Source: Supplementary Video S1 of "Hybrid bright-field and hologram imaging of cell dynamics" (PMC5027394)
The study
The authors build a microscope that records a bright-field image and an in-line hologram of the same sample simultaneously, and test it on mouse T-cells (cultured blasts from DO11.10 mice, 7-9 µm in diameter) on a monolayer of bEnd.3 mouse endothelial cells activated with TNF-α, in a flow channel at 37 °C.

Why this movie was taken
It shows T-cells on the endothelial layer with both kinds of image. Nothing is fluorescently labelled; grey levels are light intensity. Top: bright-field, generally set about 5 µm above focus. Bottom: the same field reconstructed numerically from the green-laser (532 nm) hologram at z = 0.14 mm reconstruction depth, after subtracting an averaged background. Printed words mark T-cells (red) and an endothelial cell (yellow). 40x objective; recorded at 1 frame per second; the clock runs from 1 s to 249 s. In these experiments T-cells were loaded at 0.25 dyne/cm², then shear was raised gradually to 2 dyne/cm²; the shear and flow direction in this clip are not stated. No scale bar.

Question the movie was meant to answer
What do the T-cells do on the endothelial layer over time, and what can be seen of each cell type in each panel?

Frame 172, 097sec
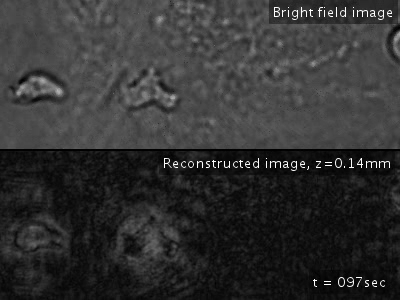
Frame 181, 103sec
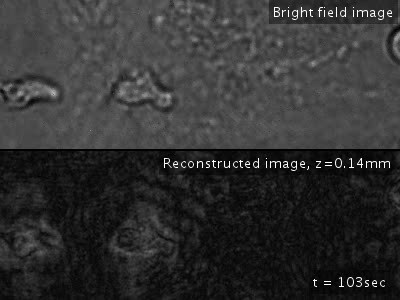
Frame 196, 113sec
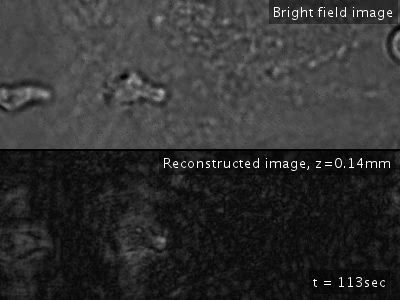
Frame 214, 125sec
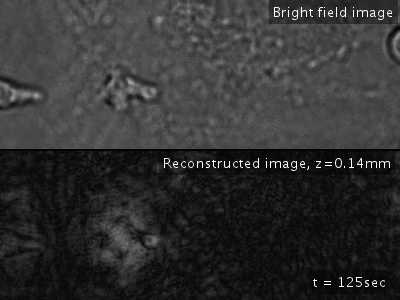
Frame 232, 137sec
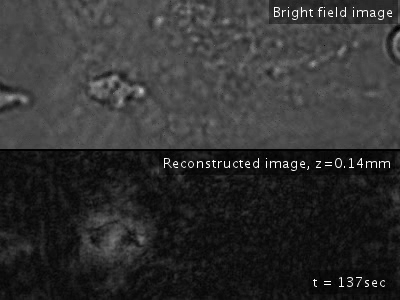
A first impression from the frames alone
The second T-cell changes crawling style as it crosses the endothelial line and becomes compact like the cell already beyond it. Seen: before and while reaching the line, the second T-cell is mostly a ragged, splayed, low-contrast fan (about 65-127 s). As most of its body passes the line (about 135-149 s) it becomes narrow and strongly rimmed on a long neck, and it stays mostly compact afterwards. The first T-cell, always beyond or at the line, is a smooth compact spindle throughout. The endothelium also looks smoother on that side. Inference: the line may separate two endothelial cells, or two regions of one cell, with different ligand levels or stiffness, so the substrate sets how the T-cell crawls. Established: TNF-activated endothelial cells can differ in adhesion molecule expression, and adhesion strength affects T-cell spreading. With one crossing cell, a spontaneous change at that moment is equally possible.

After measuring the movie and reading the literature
A crawling T-cell sharpens its outline mid-path
While its body was crossing a fixed dark line on a layer of blood-vessel cells, one crawling T-cell (1 of 1 seen to cross) changed within about ten seconds from a faint, ragged shape to a strongly outlined body on a long tail; the change is real, but a single crossing of an unidentified line cannot show that the line caused it.

What caused the change cannot be tested here: there is one crossing by one T-cell, no junction or ligand stain, and no comparable crossing in the only other movie. That something changed is well supported.

For over two minutes the T-cell's body is a pale, ragged fan with a bright tail. At about 139 s its flanks gain a strong dark rim: median rim depth goes from about -22 to -33 grey levels, the clearest step in the track and nearly twice any other 20 s change. The step survives different smoothing and, a few seconds earlier, removal of background subtraction. It is not refocusing: the cell's own uropod shows no step and fixed endothelial texture is stable.

A front lobe swells into a rounded body, the old splayed region empties, and the uropod nearly stalls for about 14 s while the body moves ahead. 'Compact' is only half right. Width falls briefly and returns, area barely changes or rises, the rim relaxes near 177 s, and at 203-219 s the cell fans again. What lasts is the sharper outline, not a smaller spread.

For a role of the line: it is much the strongest dark ridge on the path, and the body centre is near it for only 10% of the movie (the body straddles it for 18%). The sharper rim largely persists. Against: part of the front had been over the line for about 30 s while still ragged; a fainter fold crossed at about 95 s had no effect, and texture fades farther left rather than stepping at the line; speeding up began earlier. Nothing identifies the line as a junction. The first T-cell, rimmed beyond the line, is a second individual, not a control, and its front looks ragged far from the line.

Partial emergence from under an endothelial edge is possible: the same laboratory uses a missing dark peripheral shadow to recognise T-cells beneath endothelium, and one S2 cell becomes rimmed beside a pale body. But this cell's uropod stays bright and travels freely, and the authors call it crawling.

The source paper reports none of this. The nearest known result is single keratocytes changing shape at adhesion boundaries; T-cell lamellipods also differ between ICAM-1 and VCAM-1. I judge spontaneous reorganisation likeliest (53%), a substrate effect next (30%). Many tracked crossings of stained junctions would decide it.

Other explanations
1. SUBSTRATE BOUNDARY OR RELIEF AT THE LINE (ligand, stiffness or height), about 30%. For: the switch falls while the body straddles the strongest ridge on its path and contrast stays higher afterwards; cell 1, beyond the line, is strongly rimmed. Against: part of the front was past the line for about 30 s while still ragged; the fainter fold had no effect and texture does not step at the line; uropod contrast does not step on crossing at about 171 s; the line is a stroke about 40 px long with parallel streaks and no junction stain, chosen after the event; n = 1.
2. BODY PARTLY UNDER AN ENDOTHELIAL EDGE, RE-EMERGING AT THE LINE, about 12%. For: the same laboratory uses loss of peripheral dark shadows in DIC to mark T-cells beneath endothelium, which are also flatter, larger in area and slower (PMC5810271). In S2 one bright bleb grows beside a pale body and becomes a rimmed cell (rim -3 to -43). Against: in S1 the uropod stays bright and rimmed and travels about 60 px while the body is pale, unlike an anchored pore; dark-rim segments persist on the body before the switch; the automatically located waist drifts through the line rather than holding there, though this tracker often picks the uropod neck; authors call it crawling; the single-depth hologram is inconclusive.
3. ARTEFACT (focus drift, background subtraction, display), about 5%. Against: stable controls, no uropod step, step present without subtraction.

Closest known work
PMC3086868 (nearest; opened by passages): individual fish keratocytes change area, aspect ratio and edge dynamics as they cross micropatterned adhesion boundaries. Same: one cell changing at a boundary. Differs: cell type; engineered, known boundary; three cells measured per boundary type. Left as new: only a single T-cell example at an unidentified endothelial line, cause untested.
PMC10651737 (review; opened by passages): T-cells on ICAM-1 have a broad lamellipod, on VCAM-1 a less pronounced one; uropod can be raised. Same: ligand affects T-cell shape. Differs: separate uniform surfaces, no crossing.
PMC9827561 (opened by passages): uneven ICAM-1 between endothelial cells sets transmigration hotspots; neutrophils above look white and round, those beneath black and spread in DIC. Differs: neutrophils, exit sites, not crawling style.
PMC5810271 (opened by passages; same laboratory): T-cells beneath endothelium are flatter, larger, slower and lack the peripheral dark shadow; reverse transmigration is mentioned. Differs: no switch at a line during crawling.
PMC6527389 (opened by passages): direction of T-cell crawling on ICAM-1, VCAM-1 and HUVEC; no style change at endothelial borders in the passages read.

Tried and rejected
Segmented area, solidity and circularity at the first threshold: insensitive because of the halo and contaminated by endothelial texture late in the movie. Body width as a compactness measure: no lasting step. Hologram body brightness and Tamura value at the single printed depth: no clear step at 139 s (body 55.0, 71.0, 56.6; Tamura 0.537, 0.540, 0.501 for 101-127, 129-137, 139-171 s). A stationary constriction at the line, as a pore would give: not found, but the waist tracker is imperfect. My idea that many equal lines cross the path, making coincidence trivial: came out against; weak ridges are common (5 encounters above 0.8) but only this line exceeds 1.0. Calibration in micrometres: no scale bar in S1, so pixels are kept.

